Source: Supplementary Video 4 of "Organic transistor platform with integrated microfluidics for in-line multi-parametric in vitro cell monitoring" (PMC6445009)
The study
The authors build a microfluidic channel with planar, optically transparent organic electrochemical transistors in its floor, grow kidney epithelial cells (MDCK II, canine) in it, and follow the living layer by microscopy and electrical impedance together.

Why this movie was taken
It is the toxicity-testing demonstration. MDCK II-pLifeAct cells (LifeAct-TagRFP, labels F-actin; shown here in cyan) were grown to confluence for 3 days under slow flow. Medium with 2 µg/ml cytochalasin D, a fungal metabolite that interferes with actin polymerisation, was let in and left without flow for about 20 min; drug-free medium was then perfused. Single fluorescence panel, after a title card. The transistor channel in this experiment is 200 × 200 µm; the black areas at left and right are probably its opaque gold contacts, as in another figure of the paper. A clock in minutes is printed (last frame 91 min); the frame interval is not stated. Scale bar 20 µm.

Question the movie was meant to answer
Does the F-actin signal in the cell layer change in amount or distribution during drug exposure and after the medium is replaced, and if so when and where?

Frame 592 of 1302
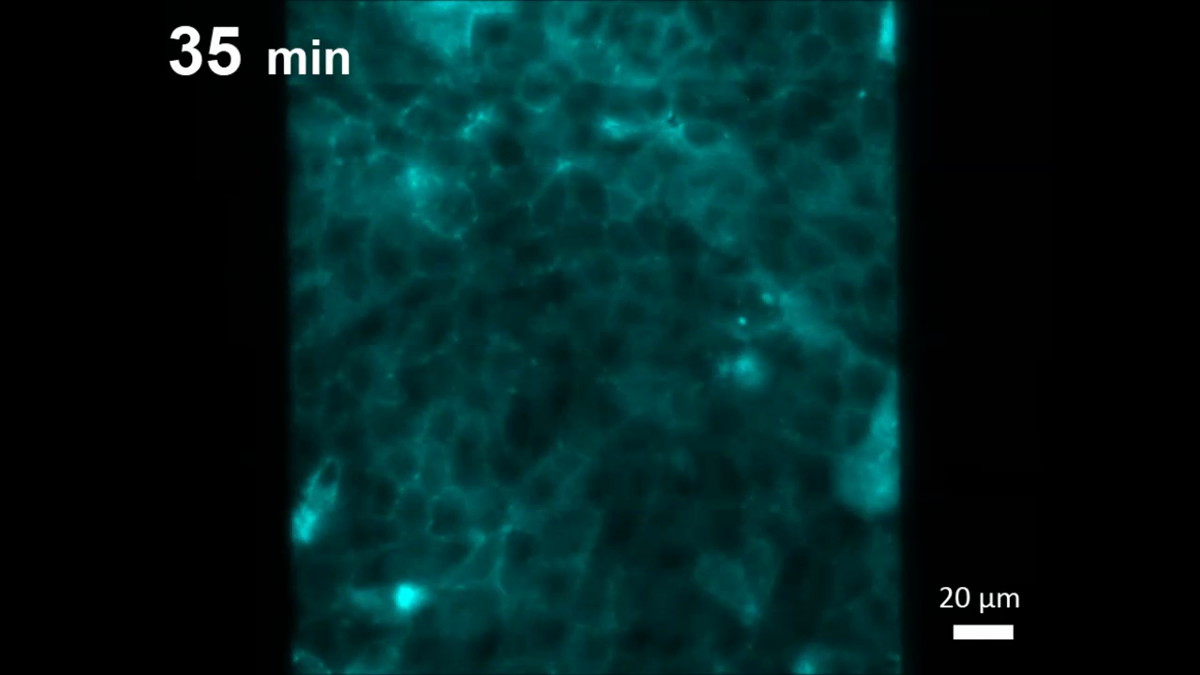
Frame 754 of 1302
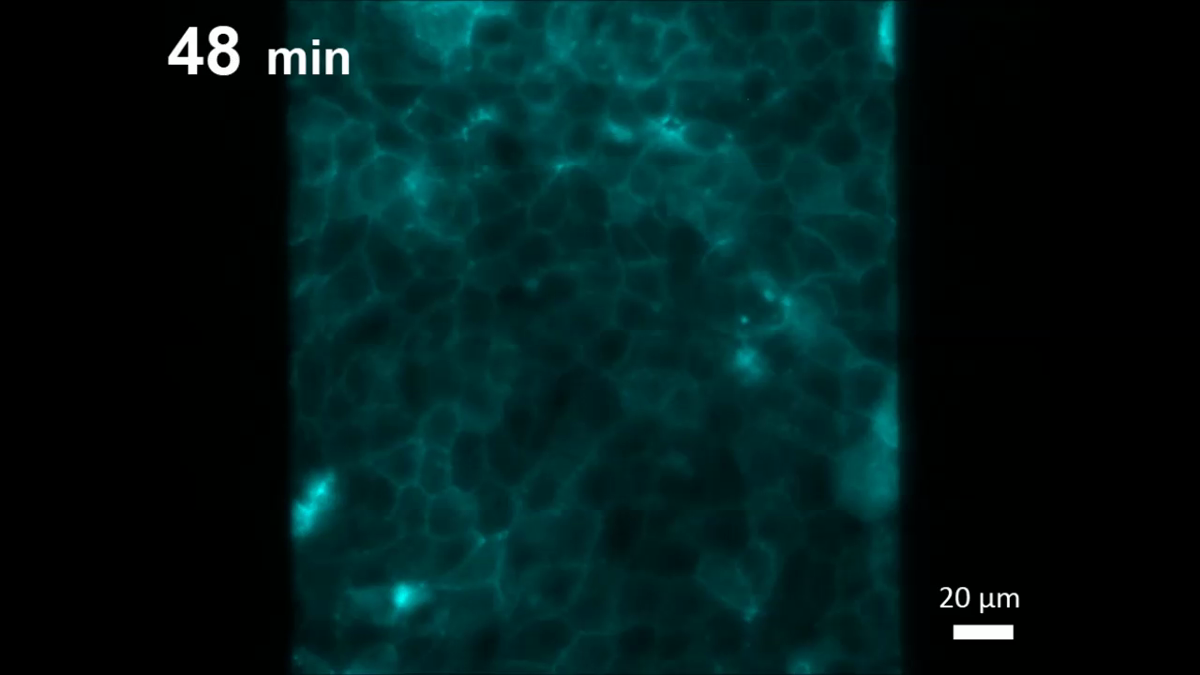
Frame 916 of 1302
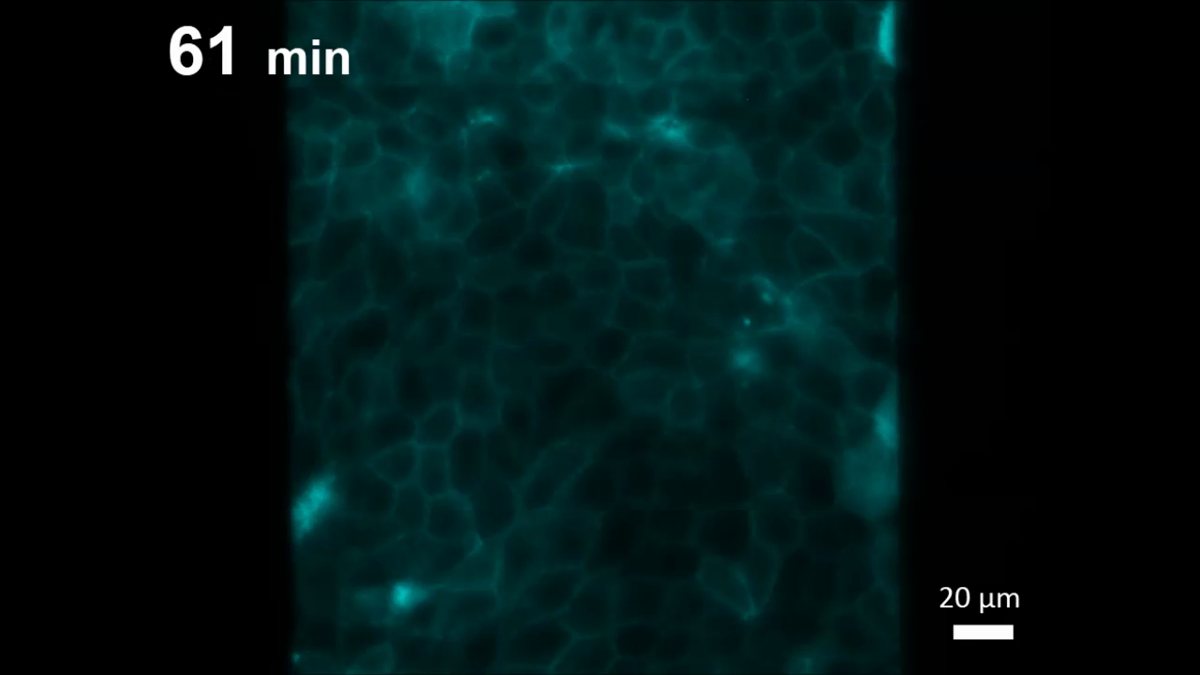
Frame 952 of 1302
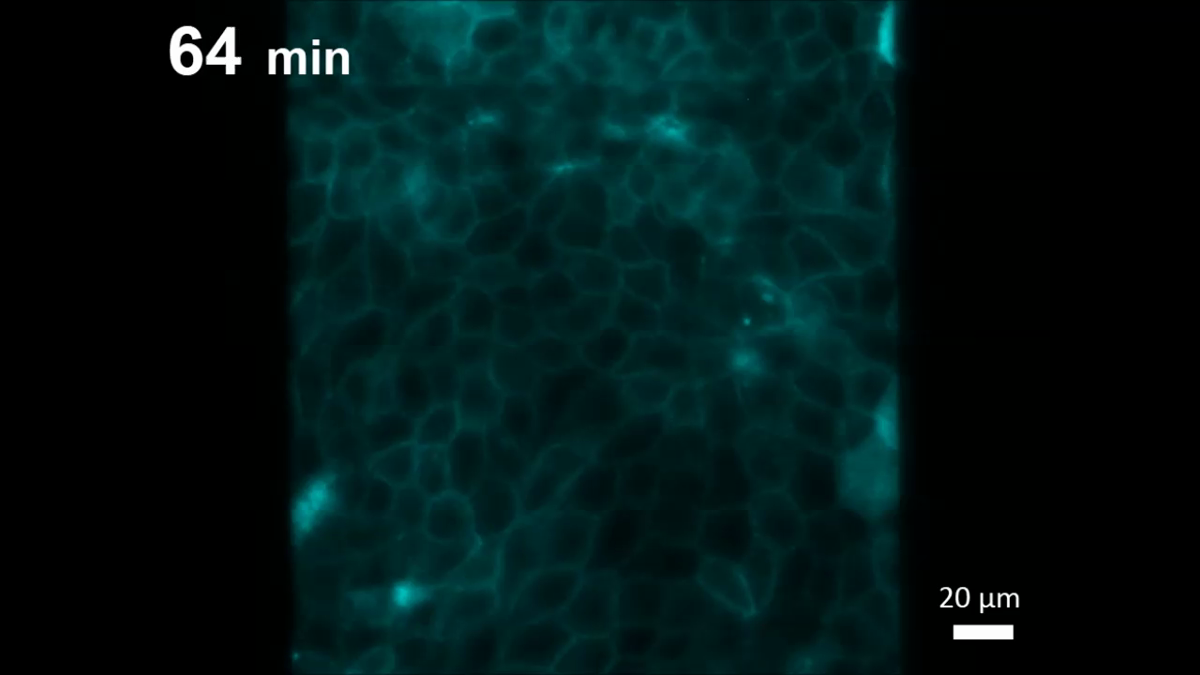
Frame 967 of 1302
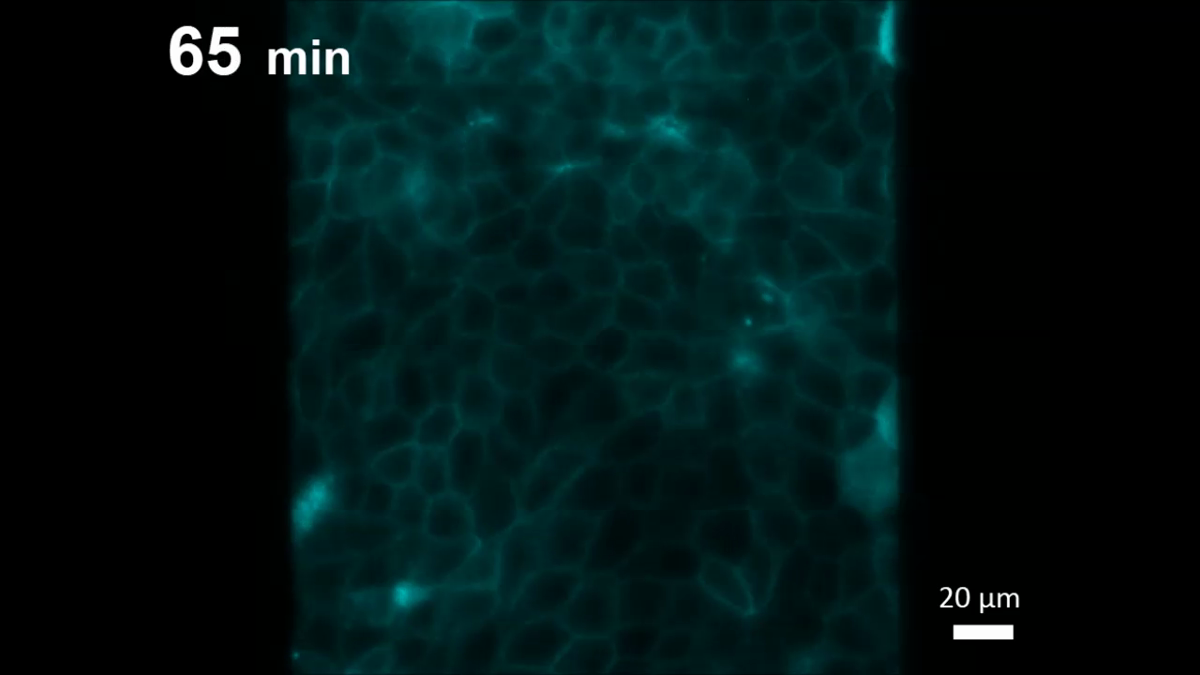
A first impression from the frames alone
One edge cell condenses around dark spaces and does not recover with its neighbours. A dim, hazy profile before the response becomes a bright body with internal dark gaps at about 32-35 min. It is a compact slug by about 41-48 min and is still compact at 64 min, when nearby borders are smooth. Only late in the movie does it broaden and gain a dim flank. The timing matches the sheet-wide break-up, so it probably shares that cause, but its outcome differs. A cell with higher contractility, weaker contacts at the metal edge, vacuolation or early death could behave this way. Persistent contraction after the belts are rebuilt would point to a bistable single-cell response.

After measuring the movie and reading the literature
Half-hidden edge cell pulls in and brightens
In one movie, one cell cut off by the opaque electrode shortened, closed a small dark gap and stayed bright after an actin drug was washed out, but its visible light rose far more than shortening alone should give, and the cause was not tested.

The movie follows a kidney-cell sheet through about 20 minutes of cytochalasin D and its washout. The first reader singled out one cell at the left electrode that seemed to condense and not recover. What can be claimed rests on one cell in one movie, and its cause is untested: there is no z-stack, viability dye, myosin marker or second drug-treated fluorescence field.

The shape change is real. The cell is a haze at first, an elongated textured cell by 13 minutes, a bright body with a dark gap at 29-38 minutes and a compact slug from about 42 minutes. Its half-maximum length falls from about 35 to about 20 µm and its upper tip retracts about 7 µm. The gap closes by about 40 minutes. Drift and clipping do not explain this. Persistence is partial: excess light falls by about a quarter between 48 and 78 minutes.

Condensation alone is not enough. A shrinking cell should keep its total light, yet box light rises 1.44-fold between 24 and 47 minutes. Only the boxes overlapping this cell, 5 of 130, exceed 1.2. Thresholded excess also rises in the top cluster, but less. The cell touches an opaque contact, so my leading guess is that hidden parts came into view. The edge-touching lobe brightens first and the centroid moves inward by about 3 µm.

Several measurements oppose that guess. The strip at the contact barely gains; interior strips gain most, and after 37 minutes the upper lobe gains more. During the fastest gain the centroid does not move inward. Brightening begins during drug exposure. Thickening, extra probe binding, or a contribution from focus remain open, so I put occlusion at 0.45.

One drug-free comparison exists, in 1 of 4 other movies. In the wound video an edge cell also grows from a sliver to a bright slug, then spreads out intact. So a bright clipped body at an edge is not in itself evidence of drug action or death, though that cell differs in spreading again.

Timing does not isolate a cause. The paper marks fresh medium at about 25 minutes, and blames perfusion for a further resistance drop. Drug, washout and flow overlap here, and no sharp sheet-wide break-up was found to align with.

Fig. 5d pictures the slug without comment. The nearest opened paper reports actin collapse by cytochalasin B and unequal recovery between cell types. What remains new is an anecdote; bistability is untestable, and interest is low.

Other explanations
1. Drug- or washout-linked contraction with thickening or added probe binding, no import, about 0.3. For: brightening begins during drug exposure; gain is largest inside the window, not at the contact; the movement overlaps the resistance minimum at about 34 min. Against: contraction alone should not add light; no other box behaves so.
2. Dying or extruding cell, about 0.15. For: compact, bright. Against: stays attached for about 45 min and gains a flank. No viability marker.
3. Focus change alone, about 0.1. For: sharpness shift near 33 min. Against: defocus spreads light rather than adding it in three box sizes and does not close a gap in one cell.
4. Flow restart as trigger, compatible with 1 and the best guess. A bright body at the right edge vanishes between frames 436 and 442, 23 min, and the authors blame perfusion for a further resistance drop. Coincidence in time only, and brightening started earlier.
5. Dark gap is a nucleus, notch or neighbour: not excluded.
6. Bistable contraction: untestable with 1 cell.

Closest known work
PMC6445009 (source, opened): the same cell pictured, uncommented.
PMC4847871 (opened, passages) is the nearest other work: cytochalasin B in chick fibroblasts and myoblasts; actin collapses into patches, fibroblasts recover within 30 min of washout, muscle cells slowly after a 72 h exposure. Same: collapse and unequal recovery. Differs: drug, cells, no sheet, no contact edge.
PMC5070803 (opened, passages): actin regrows from nodes after latrunculin washout; no persistently contracted cell.
PMC7810754 (abstract only): apoptotic extrusion in epithelia.
Left as new: only one anecdotal cell at an opaque edge. Seven searches of open abstracts found no match, which is weak evidence.

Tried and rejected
Drift: rejected. Saturation: not reached in sampled frames. Repeated frames: removed. Bleaching or normalisation: rejected, raw sum rises. Scale bar: failed twice, replaced by channel width. Break-up timing: puncta peak at 67 (19 min), stay near 50-60 to 42 min and decline slowly, so no timing match. Comparison regions, excess light over sheet from 23 to 45 min: this cell 1034 to 3818; top cluster also rises, 3657 to 5082; low-left 479 to 335; right-edge 4365 to 2944; centre cluster 684 to 568. Brightening relative to the sheet is therefore not unique, though its size is. Not run: quantitative edge-cell census in Videos 2 and 3, segmentation of neighbouring borders.

